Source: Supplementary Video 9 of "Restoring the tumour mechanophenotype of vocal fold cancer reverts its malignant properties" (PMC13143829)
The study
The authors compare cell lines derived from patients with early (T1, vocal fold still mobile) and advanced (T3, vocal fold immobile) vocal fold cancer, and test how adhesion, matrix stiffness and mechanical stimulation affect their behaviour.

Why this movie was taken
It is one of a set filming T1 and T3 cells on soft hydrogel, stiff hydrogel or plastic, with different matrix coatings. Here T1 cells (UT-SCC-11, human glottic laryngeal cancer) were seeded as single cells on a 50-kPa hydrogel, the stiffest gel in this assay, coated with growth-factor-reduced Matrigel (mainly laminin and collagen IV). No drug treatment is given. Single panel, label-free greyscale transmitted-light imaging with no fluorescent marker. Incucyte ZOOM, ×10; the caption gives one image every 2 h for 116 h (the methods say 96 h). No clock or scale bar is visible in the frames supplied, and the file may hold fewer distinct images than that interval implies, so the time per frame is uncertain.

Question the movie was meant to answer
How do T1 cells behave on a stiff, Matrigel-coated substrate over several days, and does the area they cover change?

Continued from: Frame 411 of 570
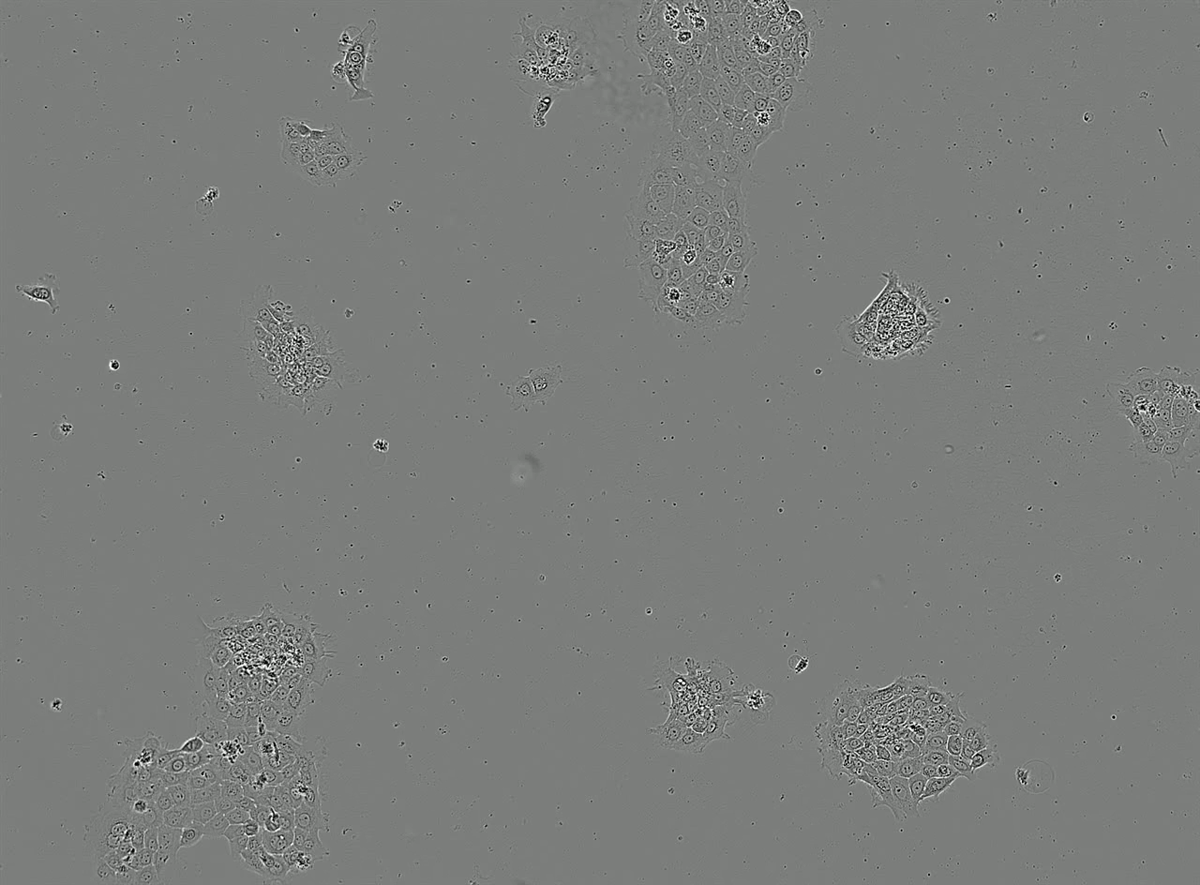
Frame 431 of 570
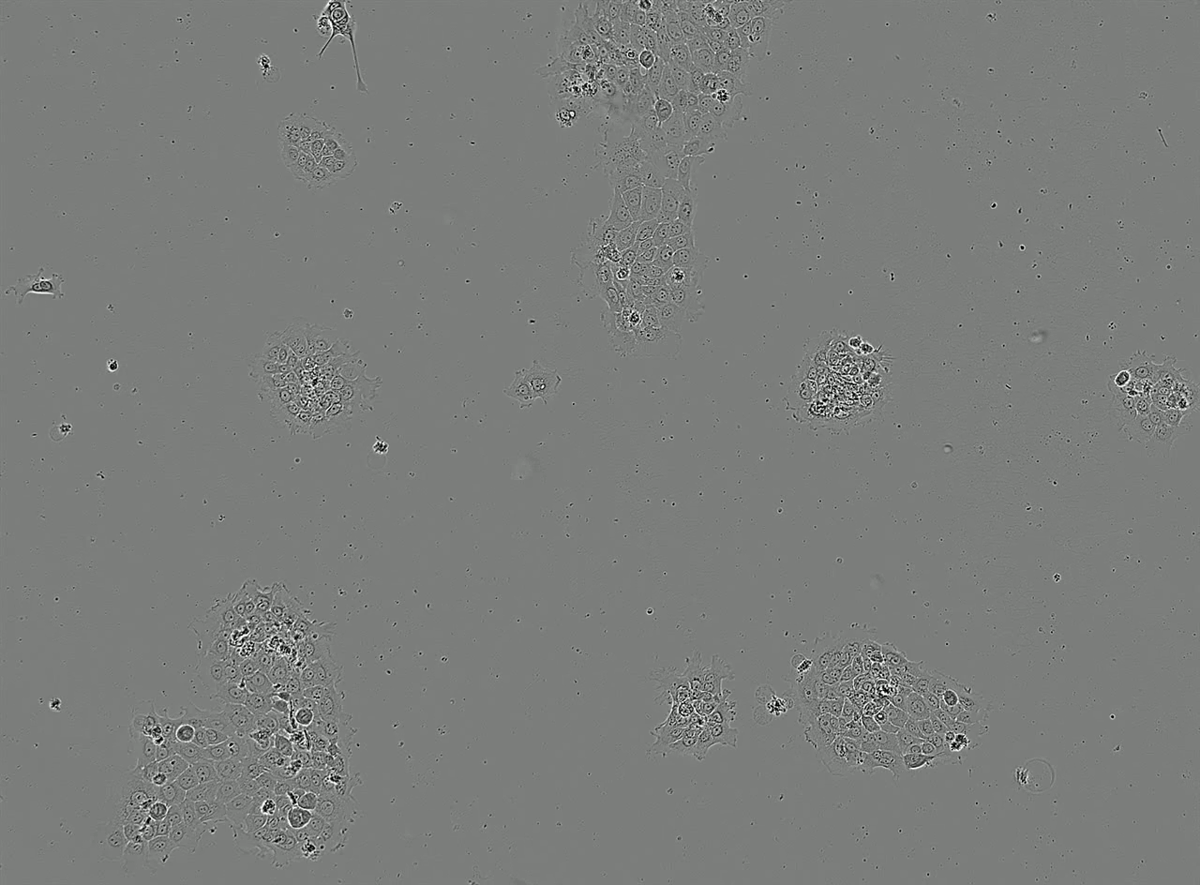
The tall sheet keeps gathering neighbours while crawling as one tissue. It shifts sideways as the granular group at the top edge creeps toward it, and the two become continuous; new cadherin junctions probably secure the join. The small left-hand and mid-field groups, two cells each, hold their positions, so this is migration.

The right-hand colony shows how contraction can serve movement. Its taut, pointed side withdraws first, then the colony advances away from it and spreads lamellae, leaving rounded cells near the old rear. Rear adhesions probably released under actomyosin tension. The left-hand colony also loosens into a broader, flatter disc.

Contact remains reversible: the lower-centre colony separates from its granular neighbour, while the lower-right island moves up to another rounded cell. Several large, smooth round cells now sit within the lower-left sheet, better mitotic candidates than the blebbed clumps, though no daughters are resolved there. The upper-left island, still alone, rises from about twelve to about fourteen cells. The lower-left sheet has also crawled further into view, so immigration still inflates apparent growth.

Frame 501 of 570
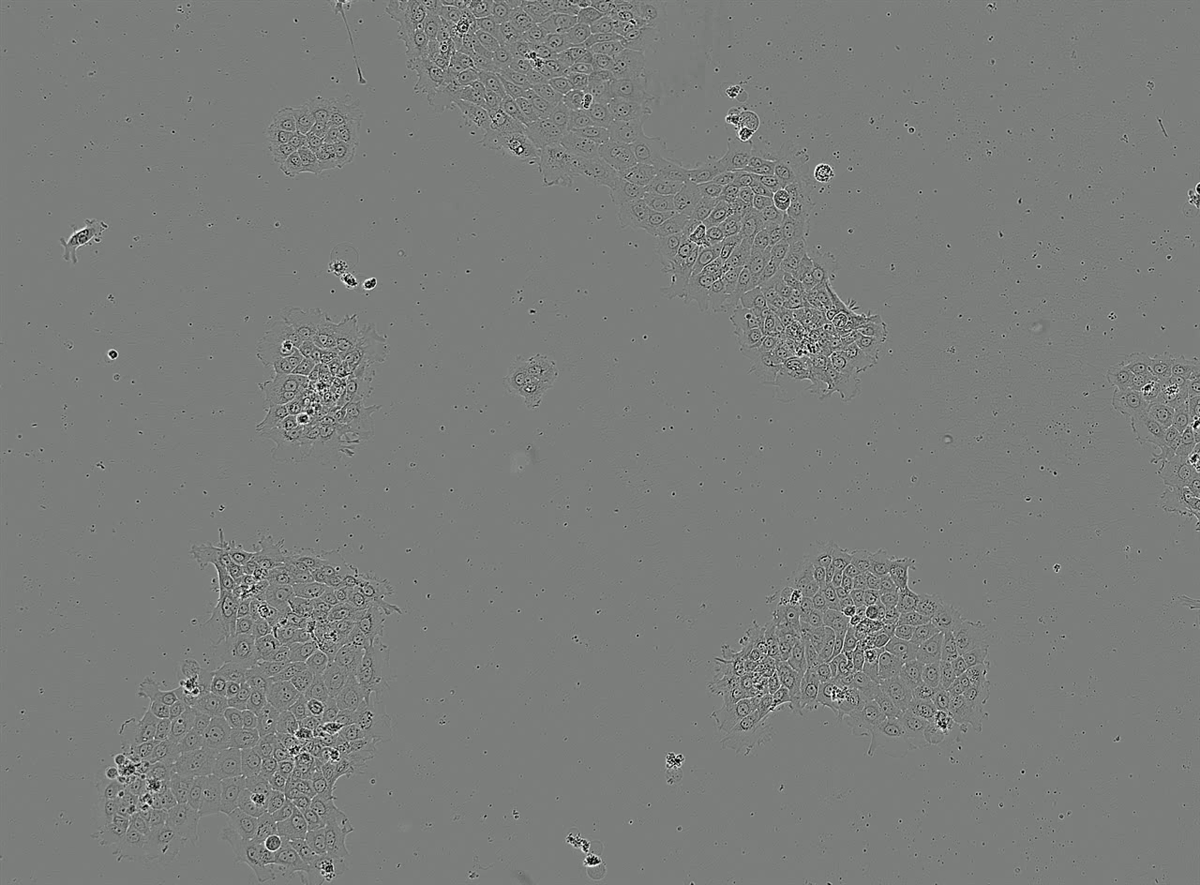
The large colonies are linking into longer, continuous sheets, with cohesion surviving strong internal pulling. The tall sheet first thins at its neck, its cells stretched across, yet the neck stays bridged by flat cells in every image. As its upper part moves left and its lower part right, it becomes a diagonal band; its lower end touches the right-hand colony through thin lamellae and the contact then broadens into one sheet. Junctions probably bore that tension throughout. The lower-centre colony likewise fuses with the lower-right island, leaving a concave notch.

Division shows in several places. The mid-field pair becomes three cells with no incoming neighbour, and the upper-left island climbs from about fourteen to about sixteen without contact. In the lower-left sheet, large round cells come and go as it flattens and extends a spiky front; one pinched into two halves at its left notch looks like late division.

At the top edge, a departing cell leaves a long tail whose tip stays fixed, suggesting persistent rear adhesion. The right-margin group flattens and extends too, partly by entering the field, so traffic still confounds covered area.

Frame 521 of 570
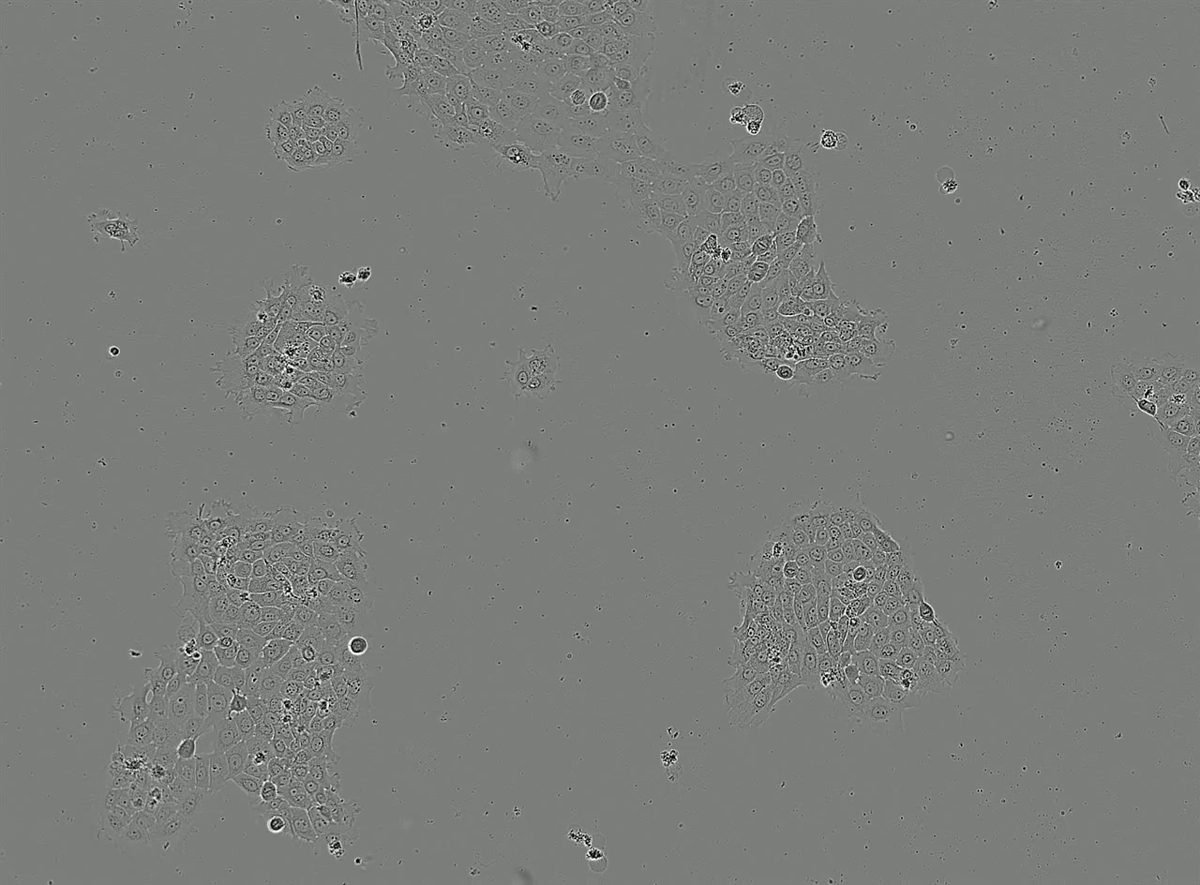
Collective tension is rounding out the fused colonies while they crawl. The lower-left sheet advances on a spread, spiky front, fills the notch in its left flank and draws in its right side. Its trailing edge now clears the field bottom, so for the moment its area can change without immigration there.

The lower-right island climbs past fixed debris and compacts into a dome, its earlier protruding lobe less distinct. Its inner cells lie elongated along the travel axis and its right edge is taut, suggesting actomyosin tension shared across junctions. The diagonal sheet keeps its stretched neck, smooths its lower half and spreads to the fixed tail at the top edge.

A flat cell on the lower-left sheet's right edge becomes a smooth sphere in place, a strong mitotic candidate, though no daughters are visible. A refractile pair at its left notch is no longer distinct once that notch fills, perhaps daughters respreading. The tiny left-hand group moves about its own length and now shows three nuclei where it had two, so even two or three cells can migrate as a unit and probably divide.

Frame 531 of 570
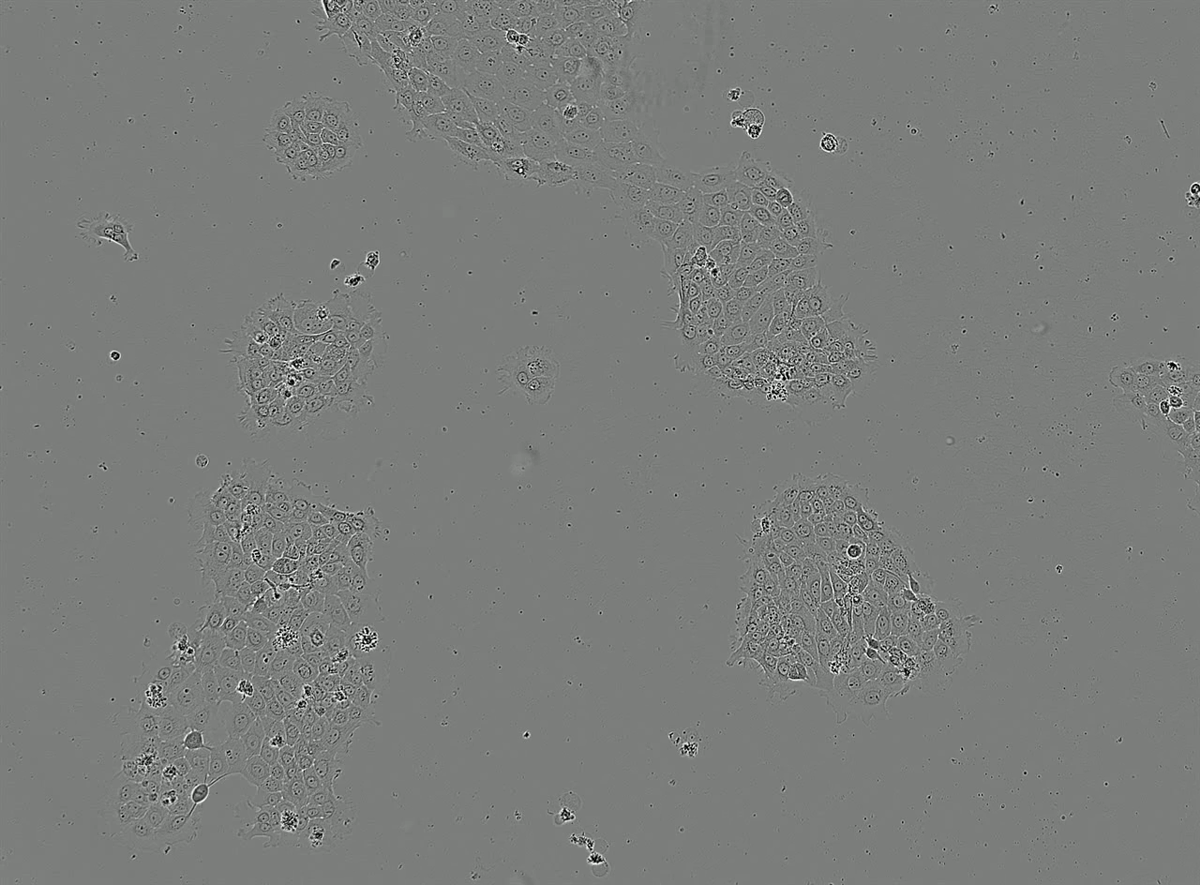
Blebbed cells stand out in the lower-left sheet while their neighbours stay joined and keep crawling. The smooth sphere on its right edge is now a granular rosette, as is a round cell near its base, and a few others are new on its left flank and interior, beside clusters that were already there. Apoptosis would explain them, but a rosette at the right margin earlier gave way to flat cells, and cells can also bleb around mitosis, so I cannot say that death is rising.

The sheet's front advances toward the left-hand colony, which creeps to meet it, so their gap narrows to about half. Behind, the notch between its trailing lobes deepens, and a stretched cell there holds on by a long, thin process, a sign that rear adhesions lag behind frontal traction.

At the top edge, the fixed tail is gone, probably released or drawn into the sheet. The lower-right island keeps climbing but loses its smooth dome as a spiky lobe spreads from its right flank, so rounding is again temporary. The tiny left-hand group polarises, broad in front and tapered behind.

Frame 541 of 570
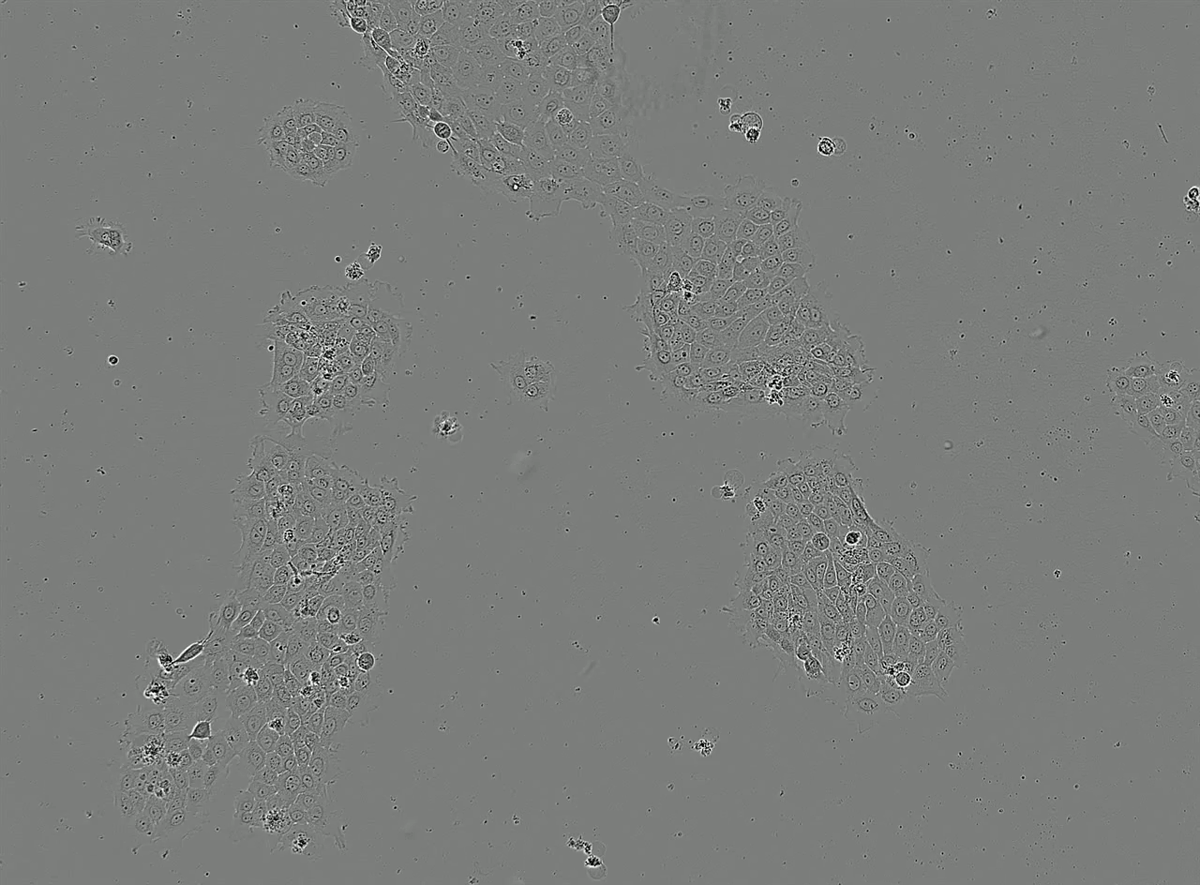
The lower-left sheet is now almost touching the left-hand colony, and it does most of the closing: its front advances while the colony mainly shifts sideways. The sheet's trailing base hardly follows, so the tissue lengthens. Front-cell traction probably outpaces release of rear adhesions. The stretched cell in the trailing notch has lost its long process, so it has probably let go or been drawn in.

The lower-right island reabsorbs its spiky flank into a smooth, taut edge, while the diagonal sheet's lower half creeps left and its neck holds. The tiny left-hand group pulls in its tail and becomes compact, so its polarity was brief.

The rosettes differ in fate. The one near the sheet's base is still blebbed, which fits death better, whereas a smooth round cell now sits close to where the right-edge rosette was. That mass could have recovered, or detached while a neighbour rounded; a granular body new in mid-field would fit detachment and resettling, but its origin is not visible.

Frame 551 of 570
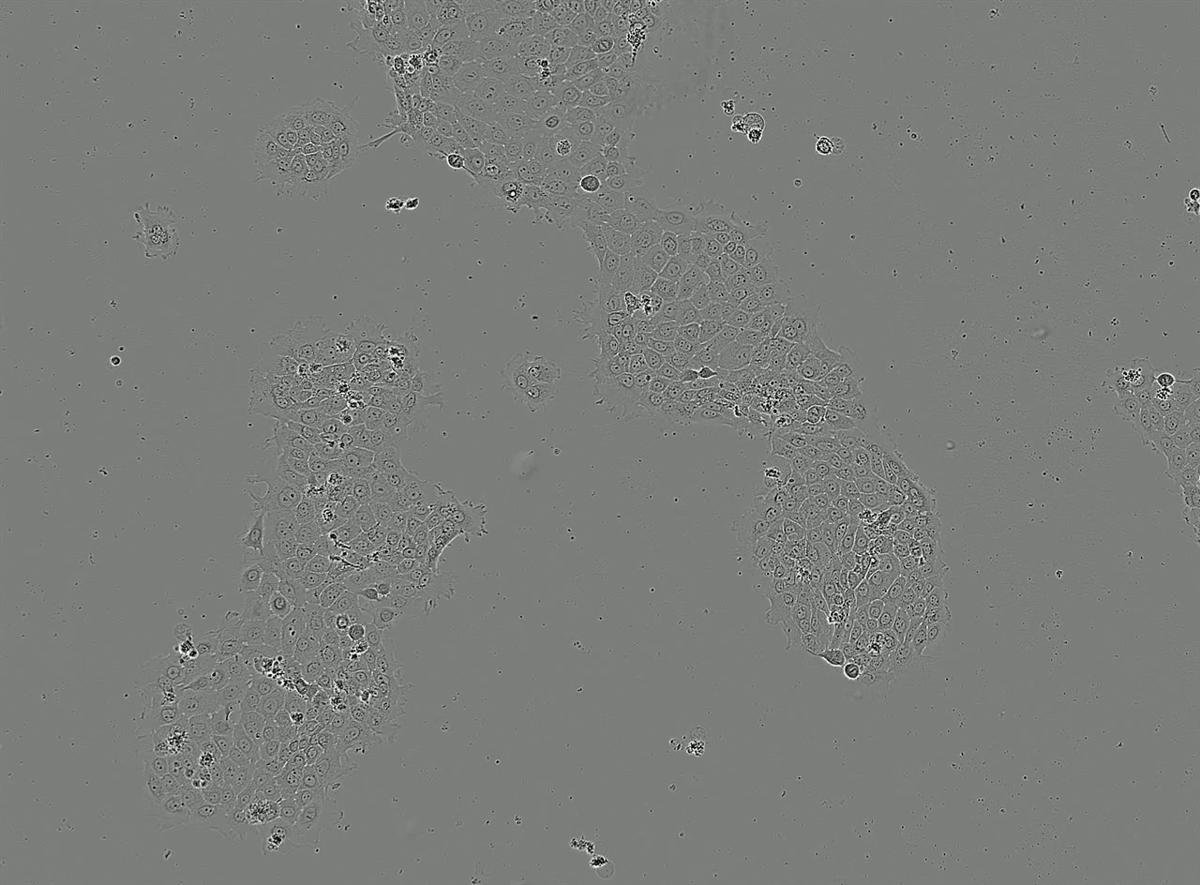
Both remaining gaps between the large colonies have closed, so the tissue is now essentially two long sheets. The left-hand colony, which had mainly shifted sideways, now moves down to the lower-left sheet, and flat cells span the former gap without an obvious seam; cadherin junctions are probably forming there. The lower-right island climbs until its crown abuts the diagonal sheet. A notch still marks that newer join, so firm cohesion is not yet shown. Its rear has advanced too, so it arrived by migration rather than just stretching forward.

Within the lower-left sheet, the cleft between the trailing lobes fills in, consistent with junctional tension and cell rearrangement. Its right flank pushes out a spiky lobe above a taut concave edge, so traction and contraction still act side by side.

The tiny left-hand group of three or so cells moves about its own length and respreads with spikes all round. The upper-left island now holds about nineteen cells, with the large sheet's spikes just reaching its edge. The granular body new in mid-field has gone, so it was probably only loosely attached.

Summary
These early-tumour cells behave as a cohesive epithelium that migrates, fuses and grows. Probably, integrin-actin traction spreads the free edges while cadherin junctions and actomyosin hold the groups together. The file holds 56 distinct images, each kept for ten frames, so at one per 2 h it covers about 110 h. In the first third, scattered spread or elongated single cells gather into islands, roughly halving the number of separate objects. From 191 to 311 (38-62 h) islands crawl intact, merge, and alternate between compaction and respreading. A fused colony rounds, then stretches without breaking and draws its arm in (331-361, 66-72 h). By 411 (82 h) broad sheets have formed. By 551 (110 h) two long sheets dominate, although the lower join of the right-hand sheet is still notched.

Proliferation adds to coalescence. The upper-left island, untouched until the end, goes from two rounded cells (191) to four (201), eight (311), about twelve (411), sixteen (451) and nineteen (551) while staying in place: a doubling time of roughly a day. The mid-field group goes from one cell to two (by 341) and three (471 on). Some blebbed cells respread and others persist, so death is probable but not proven.

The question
The T1 cells adhere, spread, migrate mostly as groups, and fuse into continuous sheets, and the area they cover increases. The rise is late: about 7% of the field at the start, 8% at 191, 9% at 311, 15% at 411 and 26% at 551, roughly three- to four-fold. Early on, cells gather without gaining area. Colonies cross the field edges (from 341 especially), so some of the gain is immigration, but the upper-left island alone grows about four-fold in area from 281 to 541 with its cell number, which is real growth.

Single-field comparisons from the same set fit a role for stiffness and stage: T1 cells on 0.5-kPa Matrigel gel stay round and form no sheets, T3 cells on this gel mostly stay rounded or clumped, and T1 cells on Matrigel-coated plastic become almost confluent. On 50-kPa gel with collagen and fibronectin, T1 cells also form spreading sheets, so Matrigel is not required. Seeding differed and each is one field, so these comparisons are suggestive only.

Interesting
1. Movement does not follow group size. A two- to three-cell group and a four-cell cluster travel well, while the upper-left island holds position from four to nineteen cells. Collective polarity or leader cells, rather than cell number alone, may drive migration. I am moderately sure. Tracking colony speed against size, with traction-force imaging and E-cadherin blockade, would test it.

2. Fused colonies fill notches, form taut edges and keep stretched necks (311-341, 431-551), as if under tissue tension. I am confident of the shapes, less of the cause. Laser cuts at edges and necks, junction imaging and myosin inhibition would test whether junctions carry actomyosin tension.

3. Blebbed or balled-up cells do not reliably mark death. Clumps respread or rejoin colonies (191-261), and a blebbed rosette at the right margin gives way to two flat nuclei within 2 h (281-291). It could be reversible contractility, mitotic blebbing or aborted apoptosis. I am fairly sure of the early cases, unsure of the later interior clusters. A nuclear reporter with live caspase-3/7 and membrane-integrity dyes, imaged every few minutes, would separate these.

